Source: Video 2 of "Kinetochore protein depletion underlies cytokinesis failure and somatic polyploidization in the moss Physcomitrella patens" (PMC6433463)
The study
The authors put fluorescent tags on conserved centromere and kinetochore proteins in moss and film them in living protonemal cells. In separate experiments they knock down some of these proteins and follow cell division.

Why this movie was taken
It is part of the localization survey, a long recording of three centromere-related proteins. No knockdown or drug is mentioned for it. Three panels, each a different line: top Citrine-CENP-A (expressed ectopically), middle Citrine-CENP-C (tagged at its own gene), bottom KNL2-Citrine (tagged at its own gene). Green is the Citrine-tagged protein, shown as a maximum projection of a Z-stack; magenta is mCherry-tubulin (microtubules, label MT), a single focal plane. Chloroplasts are autofluorescent, so not all green is tagged protein. One image every 5 min; the printed clock runs from 00:00 to 06:25, which fits hours:minutes. The top and middle panels are black in the last frame. Scale bar 10 µm.

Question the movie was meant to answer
Where is each tagged protein over time, and does its signal stay the same or change over the cell cycle?

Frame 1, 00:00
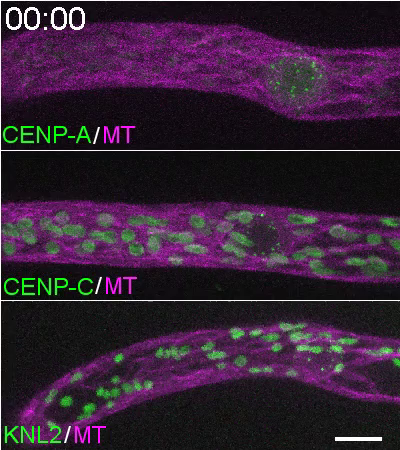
These are protonemal filament cells of moss, which extend by tip growth and divide to add cells to the filament. Each haploid nucleus carries 27 chromosomes in this species, and every chromosome needs a centromere on which to build a kinetochore, the complex that grips spindle microtubules. CENP-A is the histone H3 variant that marks centromeric chromatin. In other organisms, CENP-C binds CENP-A nucleosomes and recruits further kinetochore proteins, while KNL2 helps deposit new CENP-A. Because replication dilutes CENP-A between sister chromatids, centromeres must be restocked each cycle. The recording asks whether each protein stays on centromeres throughout or comes and goes.

All three cells are in interphase: microtubules run mostly lengthwise through the cytoplasm, no spindle or phragmoplast is present, and tubulin is largely excluded from the CENP-C nucleus. Microtubules converge at the growing apex of the KNL2 cell. CENP-A already sits in many separate nuclear puncta, consistent with dispersed centromeres, over a faint nucleoplasmic haze that is probably unincorporated protein from ectopic expression. CENP-C puncta lie mainly toward the nuclear edge. KNL2 shows only a few clear dots, but bright chloroplasts crowd its nucleus, so the count says little about occupancy. All three proteins therefore appear to be at centromeres before mitosis.

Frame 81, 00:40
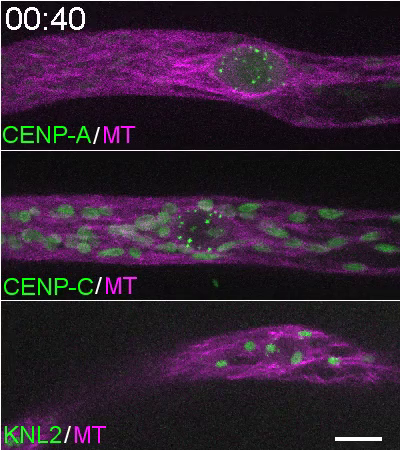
The CENP-A cell appears to be moving from interphase toward prophase. Its nucleus travels about 9 µm along the filament, probably toward the growing tip, and late in the interval microtubules gather around it, densest on its leading side and along its lower edge. The nucleus has become more oval, perhaps under force from these microtubules. Tubulin still stays largely out of it and no spindle has formed, so the envelope is probably intact.

The CENP-C nucleus travels about 13 µm in the same direction, with little perinuclear microtubule enrichment, so it may be at an earlier stage. CENP-A and CENP-C both remain in separate puncta during these moves, and the puncta become larger and brighter. Centromere compaction, added protein or better focus could each explain that.

KNL2 dots fade from view by 00:40, but the apical cell also drops out of focus and many chloroplasts disappear with it. This cannot be read as KNL2 leaving centromeres.

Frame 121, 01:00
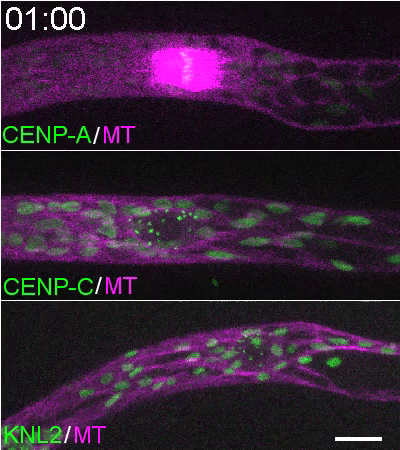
The CENP-A cell enters mitosis and builds a spindle within about 10 minutes. At 00:50 its rounded nucleus still excludes tubulin inside a perinuclear microtubule cage. By 00:55 the cage has collapsed inward, densest on the leading side, and the CENP-A puncta crowd into a smaller area, so the envelope has probably broken down. By 01:00 a dense bipolar spindle about 15 µm long holds CENP-A in a band across its equator, indicating metaphase or nearly so. Moss protonemal cells lack centrosomes, so the perinuclear microtubules probably help start the spindle. CENP-A therefore stays on centromeres through congression, while the diffuse nuclear haze is lost, as expected if unincorporated protein disperses. The saturated tubulin signal prevents judging its amount.

The CENP-C nucleus moves about 7 µm further, still in interphase with its puncta retained. KNL2 dots reappear by 00:45 as the cell returns to focus, so their earlier fading was not evidence of protein loss.

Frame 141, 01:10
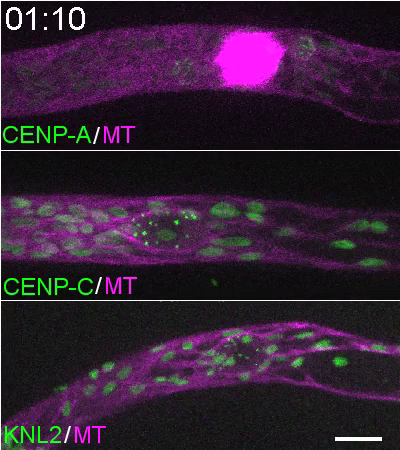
The CENP-A cell separates its sister chromatids and begins cytokinesis within 10 minutes. By 01:05 the single equatorial band has become two sets about 12 µm apart near the ends of a slightly longer spindle, confirming that 01:00 was metaphase. Centromeres have therefore moved poleward, led by their kinetochores, and are also pushed apart as the spindle lengthens.

By 01:10 the sets lie about 25 µm apart, outside a broad microtubule mass between them, most likely the phragmoplast, which guides cell plate vesicles to the division site. Each set has loosened into a round cluster of small puncta, suggesting telophase nuclei are re-forming. CENP-A thus stays on centromeres through anaphase into telophase. The puncta look dim, but decondensation, focus and loss of overlap with saturated tubulin prevent reading this as protein loss.

The CENP-C and KNL2 nuclei keep their puncta without a spindle. Microtubules outline the CENP-C nucleus more clearly, possibly an early approach to prophase.

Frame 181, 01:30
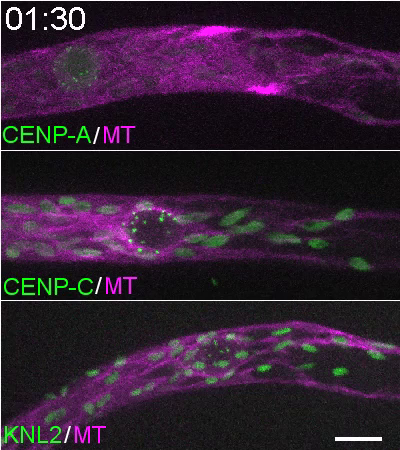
The CENP-A cell completes most of its cytokinesis, confirming that the microtubule mass was a phragmoplast. The phragmoplast tilts by 01:15, thins in its middle by 01:20, and from 01:25 survives only as two patches at opposite side walls, which shrink by 01:30. In plant cells generally, microtubules disassemble behind the growing cell plate and persist at its edge, so the plate has probably reached the cortex. The patches are offset along the filament, implying an oblique new wall, as is common in caulonemal cells.

The daughter nuclei move apart: one travels about 22 µm away from the vacuole, and the vacuole-side one leaves view by 01:25. Caulonemal moss cells keep their vacuole basally (PMC3476433), so the followed nucleus is probably the tip-side one. It swells from about 6 to 10 µm and regains CENP-A haze around persistent puncta, probably because a rebuilt envelope imports free protein. Its puncta are about half as bright as before division, as expected if each daughter keeps one sister centromere of each pair, although focus could contribute. CENP-A thus carries into G1 or early interphase.

The CENP-C nucleus rounds up within a denser microtubule cage, probably approaching prophase, with its puncta at the periphery. The KNL2 nucleus shifts about 4 µm toward the tip, retaining its dots.

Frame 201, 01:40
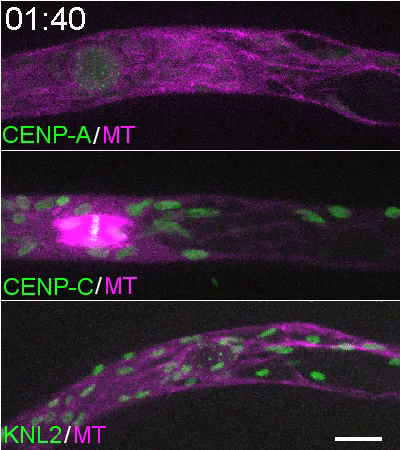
The CENP-C cell enters mitosis and aligns its chromosomes within one 5-minute step. At 01:35 its nucleus still excludes tubulin, with microtubules densest on its leading side and enlarged CENP-C puncta around the nuclear edge. By 01:40 the puncta form a narrow line across a bipolar spindle about 17 µm long, indicating metaphase or nearly so. Envelope breakdown and congression happened unseen between images. CENP-C thus stays on centromeres into metaphase, as CENP-A did, though overlap with saturated tubulin prevents judging its amount.

The CENP-A cell has disassembled its last phragmoplast patches by 01:35, so cytokinesis is probably complete. Its tip-side daughter nucleus, now about 10 µm wide, keeps fine CENP-A puncta over haze and drifts about 4 µm back toward the division site while the cell outline stays still, so the nucleus moves inside the cell.

The KNL2 cell remains in interphase, with nuclear dots retained.

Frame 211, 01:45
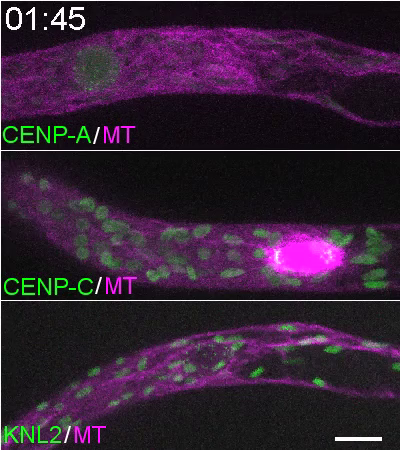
The CENP-C cell enters anaphase and separates its sister chromatids, confirming that 01:40 was metaphase. The single equatorial line of CENP-C has become two sets about 11 µm apart, near the ends of a spindle still about 17 µm long. Chromosomes have therefore moved mainly toward the poles, with little spindle elongation so far. CENP-C stays on centromeres while kinetochores are under load, as CENP-A did at a similar stage. No centromere is seen lagging, but saturated midzone tubulin could hide one. Microtubules now fill the space between the sets, probably including interzone fibres that will contribute to the phragmoplast. The whole field was recentred, so the spindle's apparent jump along the filament is not cell movement.

The CENP-A daughter stays in interphase with its nucleus in place; its puncta look fainter, though focus could explain that. The KNL2 nucleus also remains in interphase, showing finer dots, many toward its edge, so KNL2 is still present but its amount cannot be compared.

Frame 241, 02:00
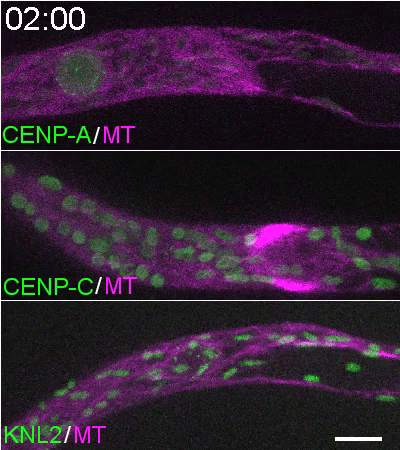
The CENP-C cell completes most of its cytokinesis within 15 minutes of anaphase. By 01:50 the spindle remnant has been replaced by a dense phragmoplast, which thins in its middle at 01:55. By 02:00 it survives as two patches at opposite side walls, offset by about 4 µm, so the new plate has probably reached the cortex and lies slightly oblique. The CENP-A cell needed about 20 minutes to reach the two-patch stage, so with images 5 minutes apart the two lines keep similar pace.

Both daughters seem to keep some CENP-C at first. Puncta lie just behind the vacuole-side edge of the phragmoplast at 01:50 and form a clear cluster, probably a re-forming nucleus, about 20 µm from its middle at 01:55, before leaving view. On the tip side only a few faint dots appear at a similar distance at 01:55 and 02:00. CENP-C therefore reaches telophase on centromeres, but may already be weakening; chloroplasts hide part of that daughter.

The CENP-A daughter nucleus shifts about 3 µm away from the division site and may still be swelling slightly, with fine puncta, mostly peripheral, over haze. Cytoplasmic microtubules end at an oblique boundary, possibly the new wall. The KNL2 nucleus remains in interphase with its dots.

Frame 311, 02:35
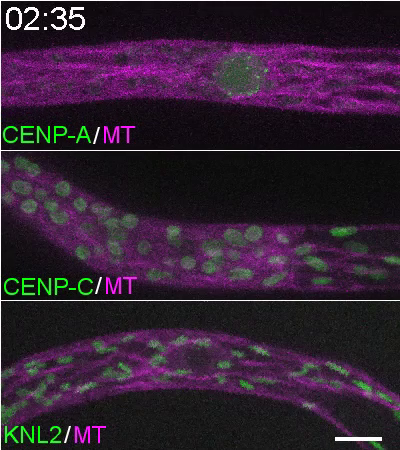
KNL2 fades from the centromeres of its interphase nucleus. Several clear dots per image remain until about 02:20 but weaken steadily, only faint ones are left by 02:30, and none can be found at 02:35. Chloroplasts in the same Z-projections stay nearly as bright and as numerous, so neither focus nor bleaching readily explains this; loss of KNL2 from centromeres is the likelier reading. The nucleus still excludes tubulin, with no spindle. Arabidopsis αKNL2 likewise marks interphase centromeres and disappears for mitosis (PMC12231567).

The CENP-A daughter sends its interphase nucleus steadily away from the new wall, about 15 µm in 25 minutes, while the oblique microtubule boundary stays fixed. Cortical shift or stage movement would have displaced both. In other moss work, KCH kinesins help position the nucleus (PMC8298521); the lengthwise arrays here fit such a route. With the vacuole beyond the wall, this is probably the apical cell. After the field is recentred, what is presumably the same nucleus, about 11 µm wide, shows sharp peripheral CENP-A puncta, so centromeres remain marked 90 minutes after anaphase.

The CENP-C cell disassembles its last phragmoplast patches by 02:10, probably completing cytokinesis. A tubulin-rich cytoplasm now meets a more vacuolated one at a sharp edge, probably the new wall. No CENP-C puncta can be identified among the chloroplasts.

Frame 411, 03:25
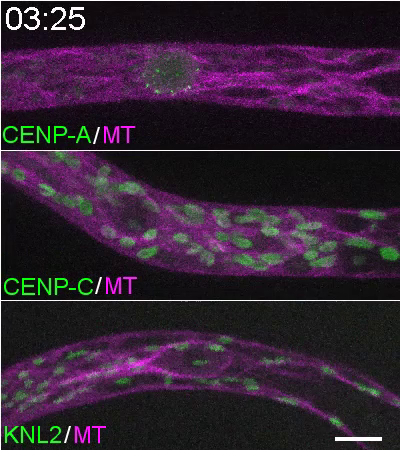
The KNL2 cell is reorganizing its microtubules, probably for mitosis, while its centromeres carry no detectable KNL2. From about 02:50 bundles gather, and by 03:25 they converge on the nuclear end facing away from the vacuole and outline an elongated nucleus about 17 µm long. It barely moves and still excludes tubulin, so the envelope is probably intact. The elongated body over it is probably a chloroplast. No KNL2 dots appear in any image of this interval although the nucleus is unusually free of overlying chloroplasts, which strengthens the reading that KNL2 has left.

The CENP-A daughter keeps moving its interphase nucleus away from the new wall, about 15 µm in 50 minutes, half the earlier pace. The cell outline stays in place, so this is intracellular transport. Behind the nucleus, microtubules bundle into strands around dark gaps, probably as the vacuole enlarges. Sharp CENP-A puncta, many peripheral, persist 2 h 20 min after anaphase, so centromeres stay marked well into interphase.

Refocusing at 03:25 reveals a tubulin-excluding CENP-C daughter nucleus about 40 µm from the presumed wall, without clear puncta; this image alone cannot establish CENP-C loss.

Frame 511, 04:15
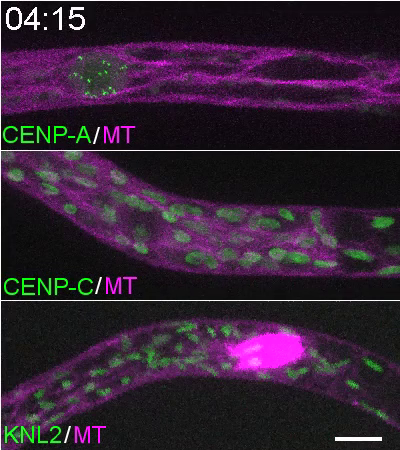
The KNL2 cell enters mitosis with no KNL2 detectable on its centromeres. From about 03:40 to 04:05 its nucleus rounds up and moves roughly 15 µm away from the vacuole, while the microtubule cage thickens, most densely on its leading side. The nucleus still excludes most tubulin at 04:05; by 04:10 a dense spindle has replaced it, so the envelope has broken down, and the spindle is about 16 µm long at 04:15. The sequence resembles the other two cells. KNL2 has been missing for about an hour and a half before breakdown, so it leaves well ahead of prophase. No equatorial KNL2 line appears, whereas CENP-A and CENP-C showed through equally saturated tubulin; the pale patches over the spindle are chloroplast-sized. KNL2 is therefore probably absent from metaphase centromeres too.

The CENP-A daughter moves its nucleus another 15 µm from the wall at an unchanged pace, while tubulin-free gaps behind it widen, probably enlarging vacuole. Its puncta become more than half as bright again while the nuclear haze stays constant, which could mean added CENP-A or more compact centromeres, unless focus improved.

The CENP-C daughter nucleus stays nearly in place and shows no distinct puncta 2.5 h after anaphase. Repeated absence makes reduced centromeric CENP-C after division more plausible, though chloroplasts remain an alternative.

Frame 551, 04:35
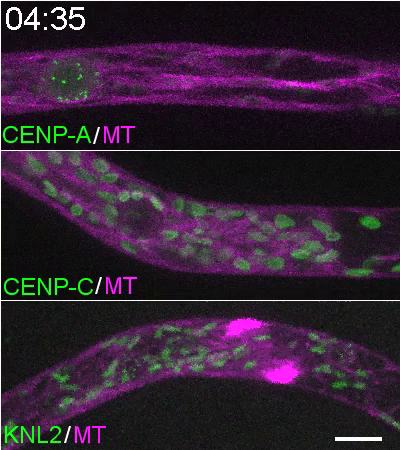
The KNL2 cell divides its cytoplasm, and KNL2 probably returns to the centromeres of both new nuclei. Its spindle becomes shorter and broader by 04:20, and by 04:25 a dense phragmoplast spans the cell, so anaphase passed between. The phragmoplast thins centrally at 04:30; by 04:35 two patches remain at opposite side walls, offset by about 9 µm. The expanding plate has therefore probably reached the cortex obliquely, at a pace like the other cells'. Fine dots, smaller than chloroplasts, appear faintly at 04:30 and as clusters on both sides at 04:35, about 18 and 29 µm from the division site. They are probably KNL2 on re-formed centromere sets. Because no dots were seen for the two hours before, this looks like reloading in telophase rather than protein carried through mitosis.

The CENP-C daughter nucleus is now sharply outlined yet still lacks distinct puncta 2 h 50 min after anaphase, strengthening the case for reduced centromeric CENP-C in early interphase. CENP-A puncta persist while their nucleus travels another 5–6 µm from the wall.

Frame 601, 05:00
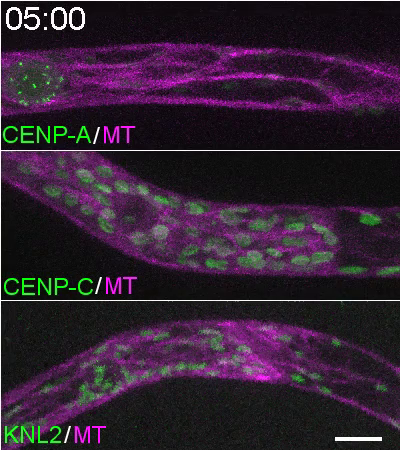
The KNL2 cell probably finishes cytokinesis and returns to an interphase microtubule array. Its two phragmoplast patches shrink unevenly, one nearly gone by 04:45, and neither remains as a dense mass by 04:50. Finer microtubules then fill the cytoplasm on one side and end at an oblique boundary at the old patch positions, probably the new wall, while the sister cell looks more vacuolated.

The KNL2 nuclei move apart. One cluster of dots shifts away from the wall by 04:40 and then leaves view; the other nucleus shifts a few micrometres the opposite way. Fine dots seem to remain there at 05:00, suggesting that the returned KNL2 stays at centromeres into early interphase, but crowding chloroplasts make this tentative.

The CENP-A nucleus travels about 8 µm further from its wall at an unchanged pace, with sharp puncta and lengthening vacuolar gaps behind it. The CENP-C nucleus barely moves and still shows no distinct puncta 3 h 15 min after anaphase; the single pale body over it is chloroplast-sized. The contrast with CENP-A suggests that CENP-C occupancy can fall while CENP-A remains, though the two lines' brightness is not directly comparable.

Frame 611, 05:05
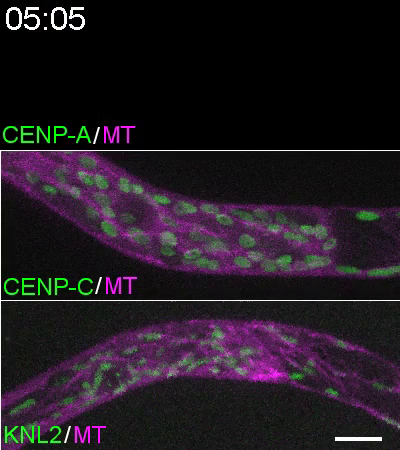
The CENP-A recording ends here, so its blank panel says nothing about the protein. Its last image, at 05:00, still showed sharp puncta almost 4 h after anaphase. This movie therefore follows CENP-A at centromeres from before mitosis through division and well into the next interphase, but not to a second division.

The CENP-C daughter remains in interphase. Its nucleus holds its place and excludes tubulin while nearby chloroplasts rearrange slightly, and it still lacks distinct puncta 3 h 20 min after anaphase. The pale chloroplast-sized body also stays, so the case for reduced centromeric CENP-C is maintained without being settled.

The KNL2 nucleus, still in interphase, is partly uncovered as chloroplasts shift around it, and a few fine dots lie in its dark interior, modestly supporting KNL2 at centromeres about 40 min after anaphase. Microtubules remain concentrated where the presumed new wall meets one side wall, either as cortical microtubules or as a last phragmoplast remnant.

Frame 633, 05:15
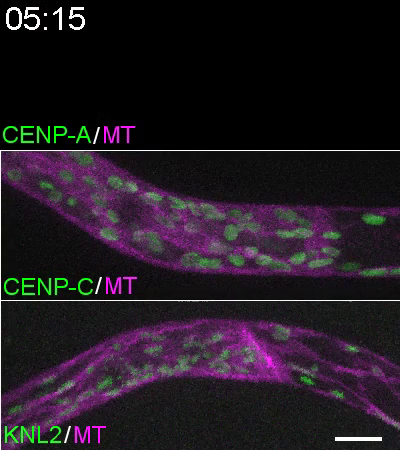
The cytoplasm-rich KNL2 daughter now appears to line its new cross wall with microtubules. At 05:05 they were densest where the wall meets one side wall; by 05:10 they form a diffuse oblique band, and by 05:15 a sharp line about 10 µm long crosses most of the cell, at the old phragmoplast position. A phragmoplast would be unlikely to re-form some 50 minutes after anaphase, so this is probably a cortical array along the finished wall. That weakens the remnant alternative and supports completed cytokinesis. Because tubulin is imaged in one plane, a focus shift could have exposed an array already present.

The KNL2 nucleus remains in interphase in nearly the same place. Fine dots are still visible at 05:10 but hard to distinguish at 05:15 as chloroplasts and focus shift, so this is not evidence of loss.

The CENP-C nucleus also stays put, still without distinct puncta 3.5 h after anaphase. Its blurred outline makes this last image weak evidence for reduced CENP-C.

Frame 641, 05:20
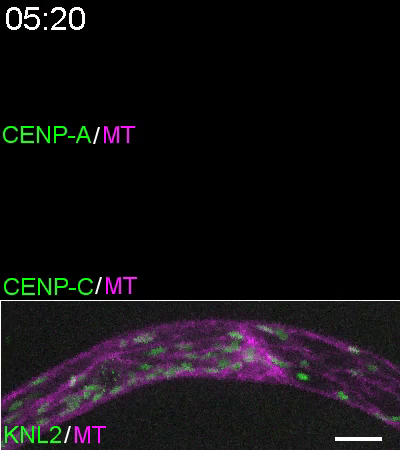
The KNL2 daughter stays in early interphase and KNL2 remains at its centromeres. About an hour after anaphase, a cluster of fine dots, much smaller than chloroplasts, stands out in the tubulin-excluding nucleus, which has not moved appreciably. Their clarity within 5 minutes supports the view that their poor visibility at 05:15 was not protein loss. At a comparable time, the CENP-C daughter showed no confident puncta, so KNL2 probably occupies centromeres when CENP-C does not, although detection differs between the lines.

Microtubules stay enriched along the new cross wall at nearly the same strength, slightly patchier than at 05:15 and overlapped by chloroplasts. The CENP-A cell also showed an oblique tubulin-rich line at its new wall within about an hour of anaphase, so this is probably a regular post-division array, although a single focal plane cannot show how it forms.

The CENP-C recording ended at 05:15. It therefore leaves reduced centromeric CENP-C after division as the likelier reading, but does not show when clear puncta would return.

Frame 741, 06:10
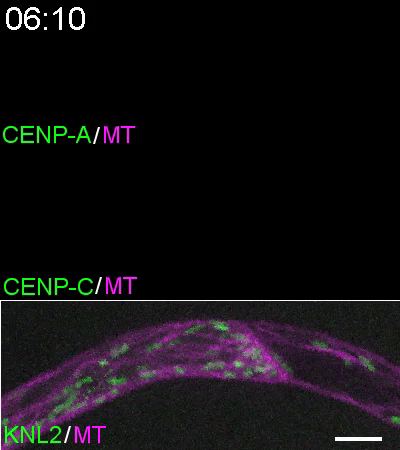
The KNL2 daughter stays in interphase, and fine dots remain in its nucleus almost 1 h 50 min after anaphase. They are clearer in some images than others, but their repeated appearance near a tubulin-poor nuclear region supports KNL2 staying at centromeres well beyond mitotic exit. The CENP-C daughter showed no confident puncta at a similar age, so the two proteins probably differ in timing, subject to chloroplast overlap and unequal detection. The KNL2 nucleus appears to move only about 4 µm further from the fixed wall, much less than the CENP-A nucleus did.

Across the wall, the sister cell probably enlarges or consolidates its vacuole: the microtubule meshwork gives way to a few lengthwise strands around a widening tubulin-free space, with chloroplasts along strands and cortex. The tubulin band along the wall persists throughout, with similar width and only a modest decline in strength. The post-division array is therefore stable over this hour, and so small a decline could come from focus.

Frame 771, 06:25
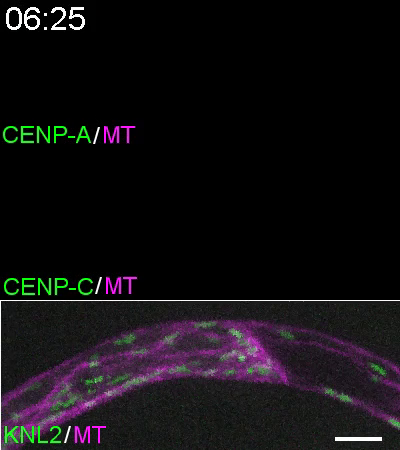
The KNL2 daughter stays in interphase, and KNL2 probably remains at its centromeres to the end, about 2 h after anaphase. Fine nuclear dots are clear at 06:15 and fewer by 06:25, when chloroplasts crowd the hardly moved nucleus, so this is not evidence of loss.

Across the wall, the vacuolated sister cell keeps transporting chloroplasts along its cortical cytoplasm and strands. One pair moves about 7 µm away from the wall in 10 minutes while another chloroplast moves a similar distance toward it. Opposite directions rule out drift; motors on microtubules or actin could drive this. Tubulin still lines the wall.

Overall, the three proteins behave differently. CENP-A stays at centromeres at every stage that could be scored. CENP-C is clear through mitosis but probably reduced in early interphase; its return was not filmed. KNL2 leaves interphase centromeres well before its cell divides, is not detected through spindle assembly, and reappears in telophase to persist into the next interphase.

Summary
Moss filament cells mark dispersed centromeres with CENP-A chromatin, then use kinetochores there to attach chromosomes to an acentrosomal spindle. At the start, all three proteins appear as nuclear puncta (00:00). In each line, microtubules gather around the nucleus, densest on its leading side, before the envelope breaks down.

The CENP-A cell reaches metaphase at 01:00 and anaphase at 01:05, and the CENP-C cell at 01:40 and 01:45. Both carry their labelled centromeres poleward. The KNL2 cell loses its dots by 02:35, builds a spindle by 04:10 and a phragmoplast by 04:25. In all three, the phragmoplast clears from its middle and survives as patches at the side walls (01:25, 02:00 and 04:35), indicating an expanding and somewhat oblique cell plate. The patches then disperse, so cytokinesis is probably complete.

The followed daughters return to interphase. The CENP-A nucleus migrates far from its new wall with its puncta intact, the CENP-C nucleus shows no distinct puncta, and the KNL2 nucleus has regained fine dots. The recordings end at 05:00, 05:15 and 06:25.

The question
The three proteins follow different timetables. CENP-A stays: its puncta persist from interphase (00:00) through metaphase and anaphase (01:00–01:05) and almost 4 h afterwards (05:00). They are about half as bright after division (01:30) and more than twice as bright again by 04:00 against a steady nuclear haze, so position is constant but amount may not be. CENP-C changes: puncta mark the premitotic nucleus (01:30) and chromosomes at 01:40–01:45, fade after 01:55, and none are distinct in the daughter nucleus from 03:25 to 05:15. It is probably reduced after mitosis and restored later in interphase, though its return was not filmed; later work also describes moss CENP-C as absent after M phase (PMC12526889). KNL2 changes in the opposite part of the cycle: dots present at 00:00–02:05 fade and are gone from 02:35 to spindle assembly, while chloroplasts stay visible, then return by 04:30–04:35 and last to the end. The companion 30-second recording likewise shows no KNL2 on mitotic chromosomes in a single focal plane. Arabidopsis αKNL2 also disappears for mitosis (PMC12231567). With one cell per line and chloroplast overlap, the exact timing remains provisional.

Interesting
1. The CENP-A daughter nucleus travels tens of micrometres from its wall, whereas the CENP-C and KNL2 daughter nuclei later barely move. Cell position or type may set migration. I am confident of the movement, less so of the cause. Whole-filament tracking, microtubule depolymerization and kinesin mutants would test it.

2. Perinuclear microtubules are densest on the leading side before envelope breakdown in all three cells, as in the apical microtubule cap described in moss prophase (PMC9072379). This local source might orient the spindle and help tilt the plate. The asymmetry is fairly clear, its function a guess. Volumetric imaging with a nucleation marker such as γ-tubulin, plus local microtubule disruption, could test it.

3. In the KNL2 line, tubulin lines the new wall on its cytoplasm-rich side up to 2 h after anaphase, while the sister becomes more vacuolated (05:15, 06:25); the CENP-A cell shows a similar line (02:10–02:30). The array might shape the wall or organize cytoplasm. I am fairly sure it exists, unsure of its role. Tubulin Z-stacks with plus-end and membrane markers, then drug treatment after cytokinesis, would help.

